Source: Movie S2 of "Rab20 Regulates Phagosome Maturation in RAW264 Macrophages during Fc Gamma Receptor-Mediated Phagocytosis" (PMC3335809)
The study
The authors film live RAW264 cells (a mouse macrophage line) taking up sheep red blood cells coated with IgG (IgG-Es), which are recognised by Fc gamma receptors, and ask where the small GTPase Rab20 is and whether it has a role in this process.

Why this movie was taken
It compares Rab20 with Rab5, an early endosomal marker, in the same cell. The cells were co-transfected with CFP-Rab20 (shown red) and GFP-Rab5 (shown green); the colours are assigned, and yellow to orange means both signals overlap. Left panel: phase contrast, showing the macrophages and IgG-Es. Right panel: merged fluorescence of the same field; untransfected cells would not be visible there. Widefield epifluorescence, not confocal, so out-of-focus light contributes. Images were taken every 10 s; the file repeats frames (about 112 distinct of 359). No clock or scale bar is visible in the first and last frames.

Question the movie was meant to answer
Where are Rab20 and Rab5 while IgG-Es are bound and taken up, and how do their distributions compare over time?

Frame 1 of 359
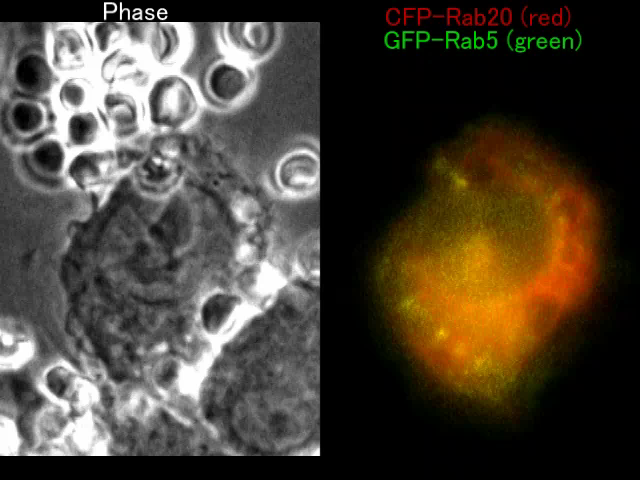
A macrophage is being filmed as it meets prey it can recognise. Fc gamma receptors bind the IgG on sheep erythrocytes, and in macrophages generally their clustering triggers Syk and PI3-kinase signalling. Actin then drives a membrane cup around the particle, which seals into a phagosome. That phagosome matures by fusing with endosomes and lysosomes, with Rab GTPases marking its successive identities: Rab5 typically arrives early and recruits the PI3P-producing kinase Vps34. Whether Rab20 joins the same membrane, and before, with or after Rab5, is what this movie tests.

At the start, the transfected macrophage is already in contact with a cluster of IgG-Es. One sits within its margin, ringed by a bright phase border, so it is bound and perhaps partly enclosed; a single plane cannot show whether its cup has sealed. Neither Rab forms a complete ring there, although a small Rab5-rich streak lies beside it. Rab20 dominates along one flank of the probable nucleus, while both Rabs overlap in the thick cytoplasm on its far side, where out-of-focus light exaggerates overlap. Rab5-rich puncta nearer the periphery are probably early endosomes. The neighbouring macrophage has no detectable signal, consistent with being untransfected.

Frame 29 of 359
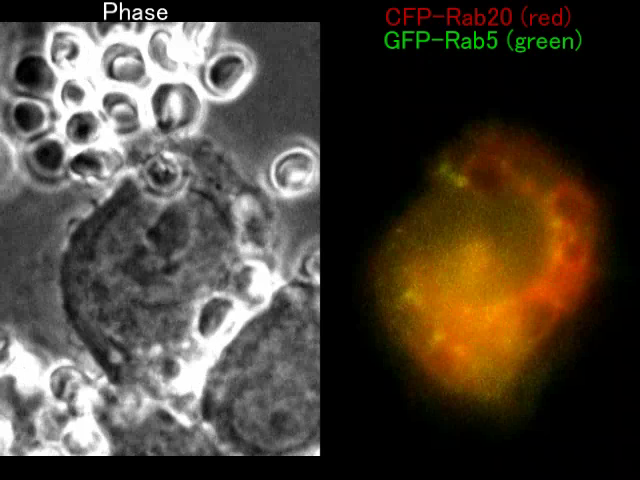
The macrophage is drawing its membrane more closely around the bound IgG-E, or is settling around one it has already enclosed. Over roughly 30 s the cell's phase outline around this erythrocyte becomes rounder and more continuous, as an actin-driven cup or the wall of a young phagosome would look. At the same place the Rab signals leave a clearer hollow, as expected of a particle displacing cytoplasm. Rab20 predominates around it as a soft collar, too blurred to assign to the particle's membrane. The Rab5 streak persists on one side as a patch of puncta, perhaps early endosomes docked nearby, without spreading into a ring.

Along the Rab20-rich flank, hollows matching phase-bright vacuoles become more distinct, while Rab5 sits in bright puncta against their inner side. These vacuoles change shape during the interval and may be macropinosomes or earlier phagosomes; Rab20-rich cytoplasm surrounds them, with Rab5 confined to nearby endosomes. Some peripheral Rab5 puncta fade or leave focus. The opposite margin loses its ruffled edge and becomes smooth, suggesting local actin remodelling, although a focus shift could contribute.

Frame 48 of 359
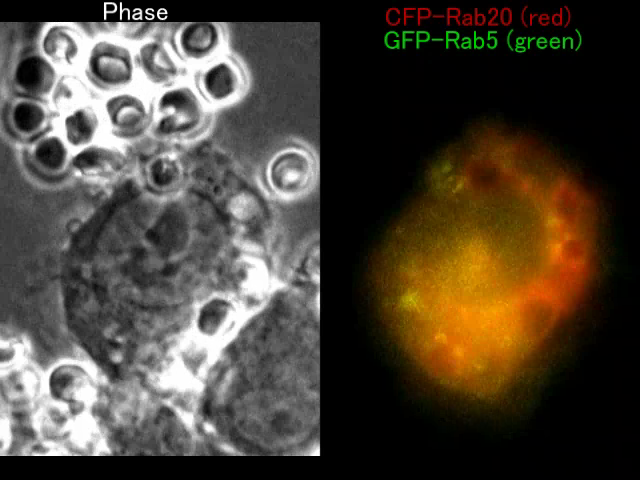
The macrophage still holds the bound IgG-E at its margin, and over about 20 s neither Rab changes much around it. The erythrocyte looks slightly more compact within a continuous outline, and the hollow it makes in the fluorescence persists, but it has not moved inward. Rab20 stays as a soft collar around it. The Rab5 streak alongside has spread into a cluster of separate puncta, lying where cell membrane pushes toward and under the neighbouring erythrocyte. These are probably endosomes gathering at an active membrane site, not Rab5 arriving on a sealed phagosome.

The opposite margin is ruffling again, so its earlier smoothing was temporary: its dense ridge breaks into granular cytoplasm, and a small projection curls into a closed loop, either a ruffle folding over or a bleb. Nearby Rab5 puncta brighten, perhaps because fresh membrane uptake feeds early endosomes there, or because they entered focus.

On the Rab20-rich flank, a phase-bright vacuole has rounded up, and Rab20 still predominates around it and its neighbours, so the two Rabs continue to mark largely different compartments.

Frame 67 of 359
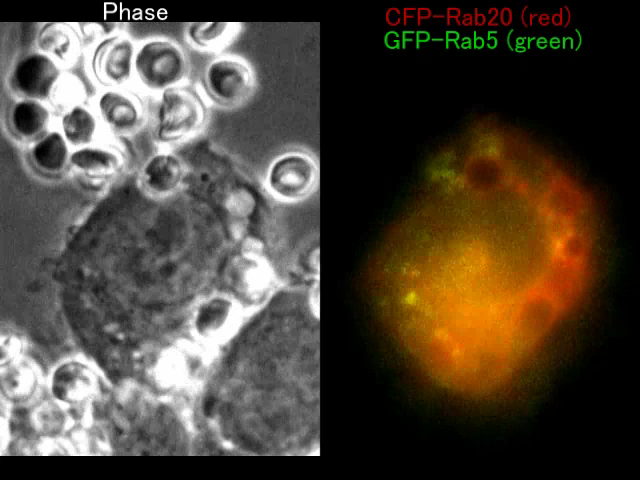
The macrophage's cup now holds the IgG-E more distinctly, and Rab5-bearing endosomes gather on the side facing the other erythrocytes. The hollow in the fluorescence matches the bound cell and has become darker and rounder, with diffuse Rab20 along much of its edge. An abrupt focus change, visible across all the erythrocytes, may account for part of this. The particle has not moved inward, so closure remains unproven.

Rab5 puncta still cluster on one flank, and a second patch now appears just beyond the particle, where a thin sheet of cell material reaches between neighbouring erythrocytes. This sheet is probably an actin-driven extension, with endosomes supplying membrane or collecting its uptake. Neither patch forms a ring.

The Rab20-rich vacuoles persist with clearer rims. At the opposite margin the curled projection is lost, while the Rab5 cluster resolves into one bright spot and smaller puncta, perhaps through endosome fusion. The earlier ridge and ruffling changes there may have been partly focal.

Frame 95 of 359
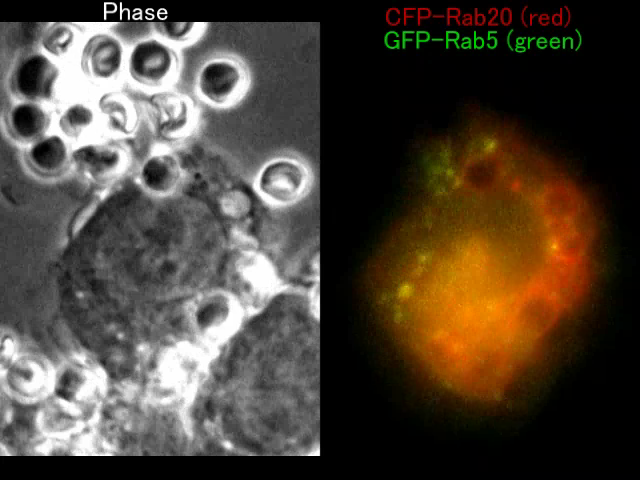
The macrophage is extending its attack to further erythrocytes while still holding the first at its margin. Over about 30 s, grey cell material appears between two erythrocytes beyond the held one. One of them becomes crescent-shaped and its neighbour more folded, which suggests that actin-driven extensions are gripping and squeezing them, although tilting could contribute. The held IgG-E has not moved inward.

Rab5 puncta beside it become more distinct, and the patch just beyond it condenses into a bright spot. Dark granules also gather in the adjoining sheet. Early endosomes are probably concentrating where membrane is being remodelled, but no Rab5 ring encloses the held particle. Rab20, by contrast, is higher in a soft collar just outside it than in the cytoplasm farther out. A Rab20-bearing phagosome already past any Rab5 stage would look like this, although blurred cytoplasm could contribute.

Along the opposite margin, a bright-edged fold lifts, probably a ruffle or bleb, while Rab5 puncta farther along that side rearrange into a short row. On the Rab20-rich flank, the uppermost vacuole keeps its place, but a smaller hollow below it fades late, through shrinkage, fusion or a focus shift.

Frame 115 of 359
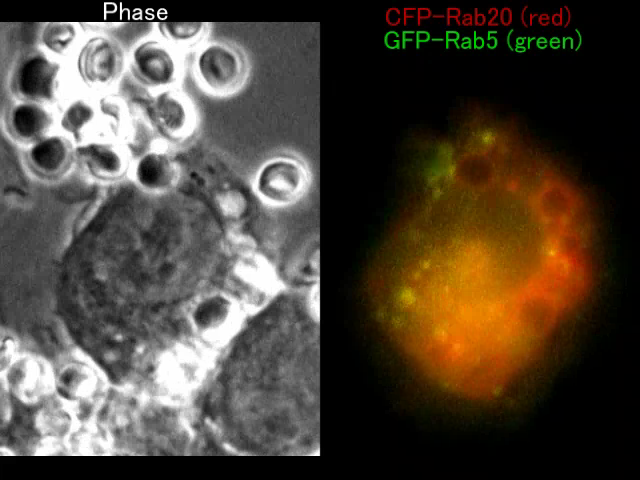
The macrophage keeps working at the erythrocyte cluster, and its grip on individual cells changes within about 20 s. Between the erythrocytes beyond the held one, the grey cell material persists while the crescent-shaped cell narrows to a sliver and its folded neighbour opens into a rounder disc. The folding was therefore reversible, through eased pulling or simple tilting, and that cell has not been engulfed. A thin grey sheet also appears beneath the cluster, beside the bright-edged fold, probably a spreading lamellipodium.

The held IgG-E stays at the margin. Its hollow keeps a soft Rab20-rich collar, while the neighbouring Rab5 puncta blur into a patch, partly because focus shifts late; Rab5 still forms no ring. The hollow of the uppermost vacuole also becomes clearer within the Rab20-rich cytoplasm, with little Rab5 around it.

One correction: the lower hollow on the Rab20-rich flank matches an erythrocyte beside the neighbouring macrophage, so not every hollow there is a vacuole.

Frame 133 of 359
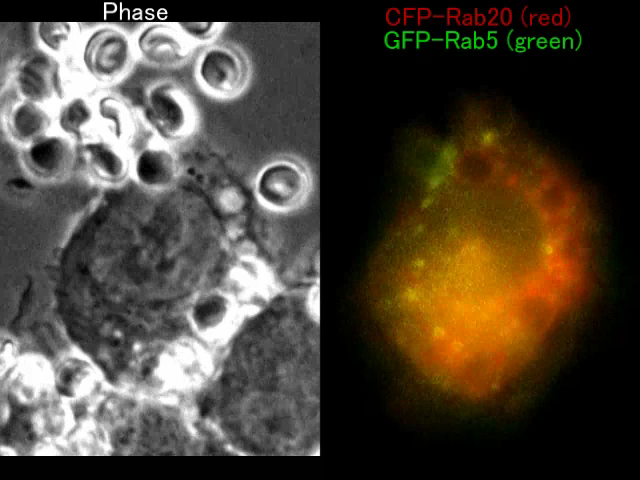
The macrophage renews its pull on one of the farther erythrocytes while the first stays where it was. Within these 20 s, the erythrocyte that had opened into a disc bends again, and a grey tongue of cell material becomes visible against it. This return to a folded shape beside the tongue fits repeated actin-driven tugging, although focus shifts and tilting could contribute. The crescent-shaped cell stays squeezed, and the held IgG-E neither moves inward nor gains a Rab5 ring; its Rab20-rich collar persists.

On the Rab20-rich flank, the uppermost phase-bright vacuole stays in place and its hollow persists, surrounded mainly by Rab20, so this compartment is stable while the cell margin remodels.

Rab5 puncta beside the held cell sharpen into an elongated streak, whereas the bright Rab5 spot on the opposite margin breaks into fainter puncta, through dispersal or defocus. The bright-edged fold flattens against the cell, as a collapsing ruffle would.

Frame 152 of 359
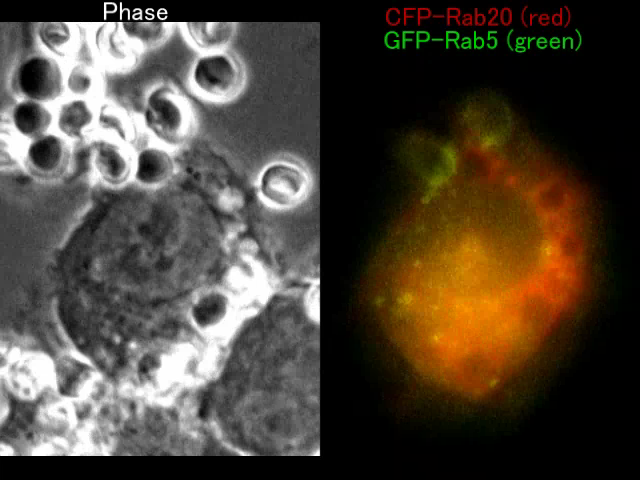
The macrophage is now building phagocytic cups around two further erythrocytes, and their walls are richer in Rab5 than the rest of the cell. Over about 20 s, a faint rounded outline emerges in the fluorescence exactly where the folded erythrocyte lies, with a Rab5-rich patch at its base. On the other side of the held IgG-E, formerly diffuse signal resolves into a second rounded contour around the adjacent erythrocyte, with the Rab5 streak along its base. Rab20 follows both contours faintly. Thin cytoplasm rising around each particle, probably pushed by actin, would explain them. The outlines are weak, so they may report cytosolic Rabs in the cup wall rather than membrane recruitment, and closure is not shown.

This revises my earlier reading: the two Rab5 patches mark the bases of these neighbouring cups more than the held particle.

Around the held IgG-E the fluorescent hollow fills in, with Rab20 strengthening relative to Rab5, perhaps as Rab20-bearing cytoplasm moves over it, though a focus shift contributes. On the flank, the vacuole hollow persists within Rab20-rich cytoplasm.

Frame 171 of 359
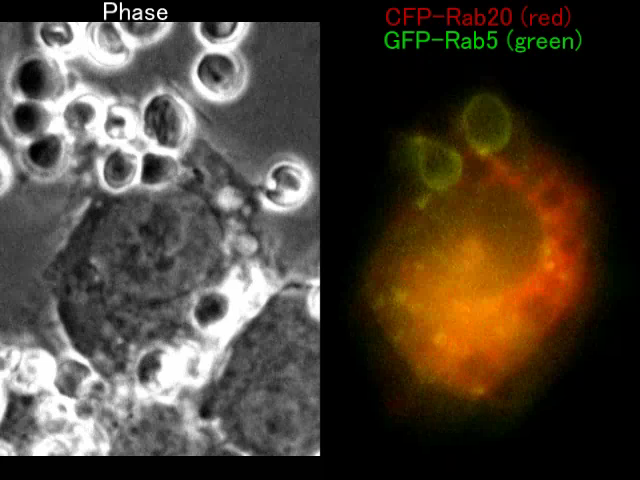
The macrophage now surrounds both erythrocytes flanking the held one with thin, continuous rims, so their uptake is well advanced. Both rims sharpen within a single 10 s step and persist in the next image. The nearer erythrocyte becomes a compact disc; the farther one broadens and looks striated. An actin-driven cup closing over each particle would explain the reshaping, although focus and tilting contribute. The sharper rims make Rab recruitment to membrane more likely than before, but cytosolic protein in thin cup walls remains possible, and sealing is unproven.

Rab5 stands out because little else in the cell is so rich in it, yet Rab20 traces both rims as well, and both signals overlap there. Signal spill-over could add to the Rab20 rim, but macrophages expressing Rab20 without Rab5 also form such rims around IgG-Es during uptake. At this sampling neither Rab can be said to arrive first. The held IgG-E still lacks a ring. Near the Rab20-rich flank, another erythrocyte indents where cell material approaches, perhaps through new contact.

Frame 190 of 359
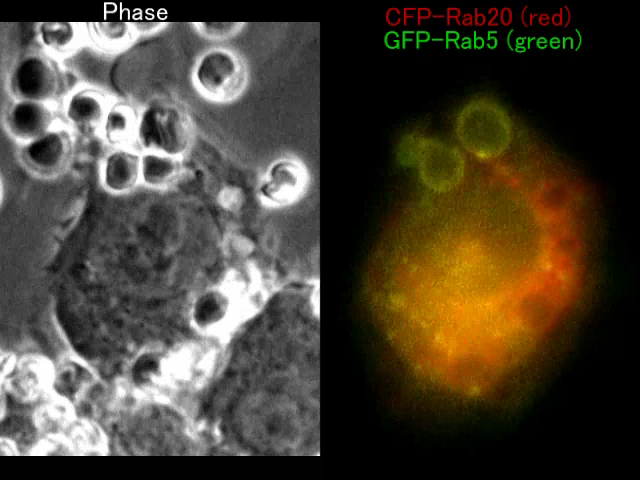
The macrophage keeps both flanking erythrocytes inside rims carrying Rab5 and Rab20 for about another 20 s, while still deforming its prey. The farther erythrocyte becomes shorter, broader and more deeply striated, and its rim rounds with it, as expected if an actin-rich cup is squeezing a flexible cell. The rims' persistence through this reshaping favours true enclosing membrane, though sealing remains unproven. Both Rabs strengthen on the farther rim, so neither is yet displacing the other, and a spot rich in both stays at its base. The held IgG-E still has no ring.

Beyond the nearer rim, a diffuse Rab5 flare condenses into a small rounded body over granular cell material between erythrocytes. It is probably folded membrane or a macropinosome, since no erythrocyte clearly fills it.

A smooth, curved edge emerges past the farther erythrocyte and advances into open space, probably a thin lamella or bleb too thin to show either Rab. Along the opposite margin, the fold becomes ragged again, consistent with renewed ruffling.

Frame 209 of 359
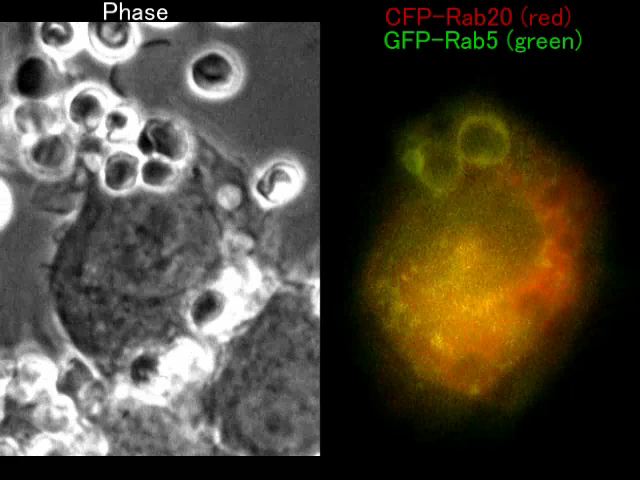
The macrophage keeps the farther erythrocyte inside a rim carrying both Rabs while the nearer rim loses its regular shape. Over about 20 s, the nearer rim draws into a point toward the cell body in both signals, although its erythrocyte barely changes outline. Loose enclosing membrane or a fusing endosome could make that point. The rim looks fainter against its surroundings late in the interval, but the signal on it does not drop clearly and focus shifts, so Rab5 loss is not shown. On the farther rim Rab5 and Rab20 both brighten.

Between the nearer erythrocyte and the adjacent granular material, the Rab5 flare condenses into a bright spot as a small phase-bright body swells at the same place. This match strengthens the macropinosome reading: a fluid-filled vacuole carrying Rab5.

The farther erythrocyte's striations resolve into one curved crease as it becomes more compact, suggesting continued squeezing by its cup. The held IgG-E beside it rounds up, perhaps because pressure from this neighbour eases, yet it still gains no ring. Rab20 remains most concentrated on the vacuole-rich flank.

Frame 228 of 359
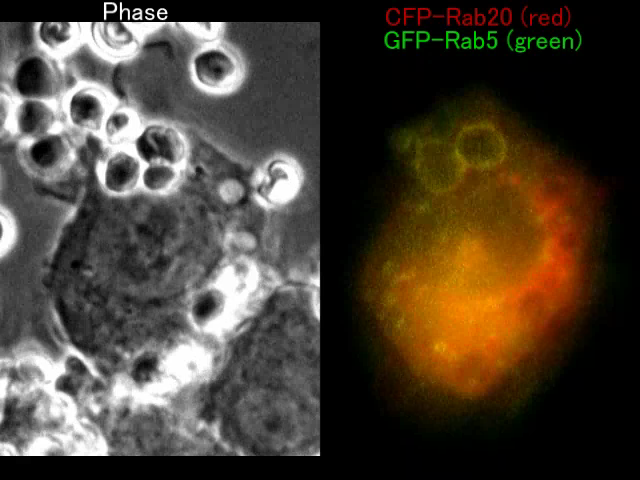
The macrophage keeps both erythrocytes inside rims carrying Rab5 and Rab20, and the nearer rim recovers a rounded contour. Its drawn-out point disappears and its outline again follows its erythrocyte. Rab5 signal falls relative to Rab20 across the whole cell within one image, a swing seen before in both directions and so probably focus or exposure rather than bleaching. Set against the nucleus, the balance at the rims is unchanged, so Rab5 is not yet leaving them. Rab20 traces the same contours, brightest where the two rims meet, and is strongest overall on the vacuole-rich flank.

The farther erythrocyte becomes more compact in this 20 s, its single crease bends into a hooked fold, and its rim tightens slightly, as expected if the enclosing membrane still squeezes it. The held IgG-E remains without a ring.

Beside the nearer rim, the Rab5 flare gives way to small puncta as the phase-bright body vanishes. A macropinosome could have shrunk or broken up, although the accompanying focus change leaves this uncertain. Grey cell material there later narrows into a tongue, suggesting continued protrusion between erythrocytes.

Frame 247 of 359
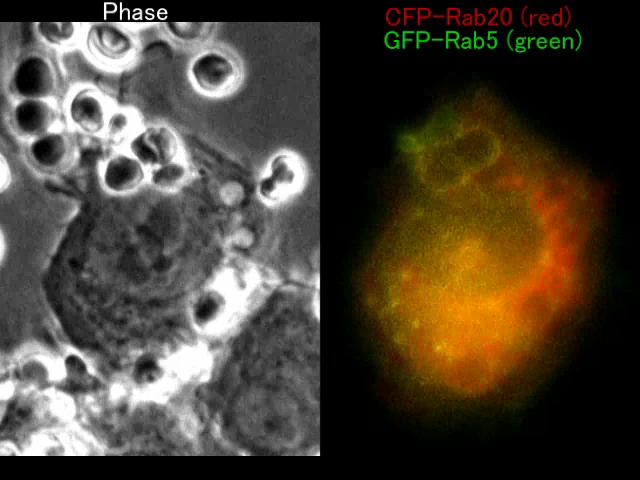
The macrophage keeps squeezing the farther erythrocyte, and the rim carrying both Rabs deforms with it. Over about 20 s the rim changes from nearly round to an oval slanting toward the nearer rim, while its erythrocyte becomes more angular around a deepening fold. The held IgG-E beside it flattens into a lens but still has no ring of its own. The two rims now press together, and both Rab signals at their shared border fall close to the level inside each particle. Fusion of the two compartments could thin that wall; both erythrocytes remain distinct, so crowding or a tilted wall could explain it too. Rab20 outlines the pair clearly, and Rab5 around the particles begins to fall relative to Rab20 more than it does over the nucleus.

Beyond the nearer rim, the tongue breaks into granular and phase-bright bodies as Rab5 concentrates again in a bright spot, probably renewed ruffling and endocytosis. Fainter Rab5 signal extends toward the small, previously squeezed erythrocyte, perhaps an early cup, although no rim encloses it.

Along the opposite margin, the bright-edged fold flattens away and the cell edge bulges outward, suggesting local spreading. Rab20 remains concentrated on the vacuole-rich flank.

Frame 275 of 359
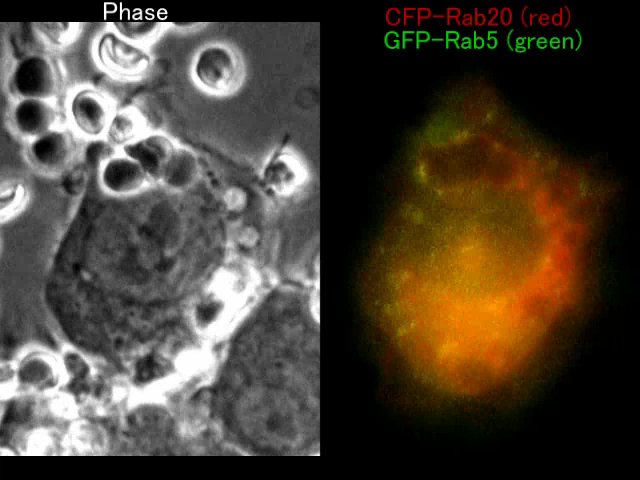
The macrophage's two rimmed particles now lose Rab5 while keeping Rab20. Over about 30 s, the separate Rab5 rims fade and break into arcs and a bright patch. Over the same interval Rab20 keeps a nearly continuous outline around the pair, clearest midway. The Rab5 fall is larger there than over the nucleus, so a focus change alone does not explain it. It fits phagosomes that had acquired both Rabs now releasing Rab5 first, although the cup's thin cytoplasm giving way to Rab20-rich cytoplasm could contribute. The wall between the two particles also becomes hard to see in either signal, as fusing phagosomes or a tilted wall would look.

The long-held IgG-E changes abruptly: the flattened erythrocyte rounds up, then within one 10 s step expands into a grey disc and loses much of its bright phase border. Swelling with haemoglobin loss would do this, and so would a turn or rise into focus. The change does not date its enclosure, because enclosed erythrocytes in a companion recording keep bright borders. A hollow at the same place is bordered mainly by Rab20 without a Rab5 ring.

The farther erythrocyte becomes wedge-shaped against the newly rounded disc, suggesting crowding. Beyond the nearer one, the Rab5 flare disperses while a dark column of cell material persists.

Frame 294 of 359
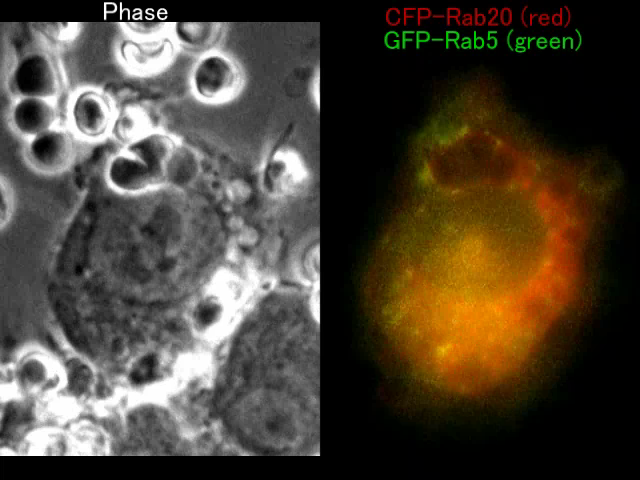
The macrophage packs two of its erythrocytes tightly together, and they may now share one compartment. Over about 20 s, the dark erythrocyte and its wedge-shaped neighbour close against each other until one bright phase outline runs around both, with only a bright cleft left on the outward side. In the same region the fluorescence shows one sharper hollow, with no wall across it in either Rab signal. This fits fusing phagosomes or a shared cup, although overlapping cells and blur could hide a wall. The grey disc beside them persists, so it was not a passing focus effect; lasting haemoglobin loss is the simplest reading.

Rab5 is reduced to patches on the outer side of the hollow, whereas Rab20 borders most of it and is strongest near the grey disc. These are the same particles that earlier carried rims of both Rabs, so Rab5 has left them while Rab20 stays. Surrounding Rab20-rich cytoplasm adds to the border, so how much is on the phagosome membrane is uncertain.

On the vacuole-rich flank, a faint rounded contour appears around a separate erythrocyte, perhaps an early cup. Beyond the cluster, dark membrane curls into a loop and then breaks up, as a ruffle would.

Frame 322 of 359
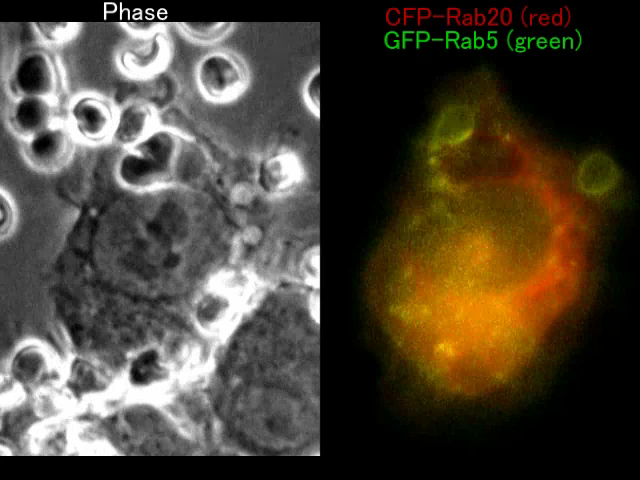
The macrophage is forming cups around two more erythrocytes, so uptake is staggered across the cluster. On the vacuole-rich flank, the faint contour seen earlier becomes a clear ring matching its erythrocyte within about 10 s, then brightens over the next 20 s. Near the first group, a diffuse Rab5 patch condenses more slowly into a disc with a bright crescent on its base, as the small squeezed erythrocyte there opens from a bright sliver into a mottled, rounder body. This supports the early cup I suggested there. Cytosolic protein in thin walls could contribute, and sealing is unproven.

Rab20 follows both new contours at the same time as Rab5, so these particles begin with both Rabs and are relatively Rab5-rich, as the first pair did. The older hollow differs: Rab20 borders it more continuously on the grey disc's side, while Rab5 puncta stay opposite. The contrast fits Rab5 being released before Rab20. The two dark erythrocytes remain pressed together.

Beyond the cluster, a thin membrane veil spreads between erythrocytes, then gathers into dark lobes, as a collapsing ruffle would.

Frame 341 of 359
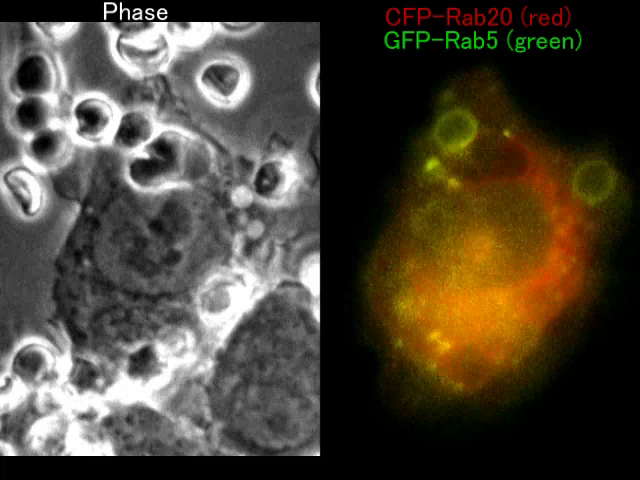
The macrophage is completing, or nearly completing, a rim around the small, previously squeezed erythrocyte. Over about 20 s, the disc with a bright basal crescent clears in the middle and sharpens into a ring, while the mottled erythrocyte becomes darker and rounder. A cup extending from its base would explain this sequence. Rab5 recruitment to membrane is likely, although sealing remains unproven and a late focus change sharpens the view. Rab20 forms the same ring at the same moment, weaker relative to Rab5 than elsewhere in the cell. The ring on the vacuole-rich flank, also carrying both, persists as its erythrocyte shifts slightly toward the cell, consistent with being pulled in.

At the base of the sharpened ring, scattered Rab5 puncta condense into a bright spot and a smaller neighbour, with Rab20 signal in the same spots; they are probably clustering or fusing early endosomes. The older hollow, where the dark pair presses closer to the grey disc, keeps a Rab20 border with little Rab5. New particles thus carry both Rabs, and the older ones mainly Rab20.

Beyond the cluster, the arched ruffle flattens into granular material late, as if collapsing.

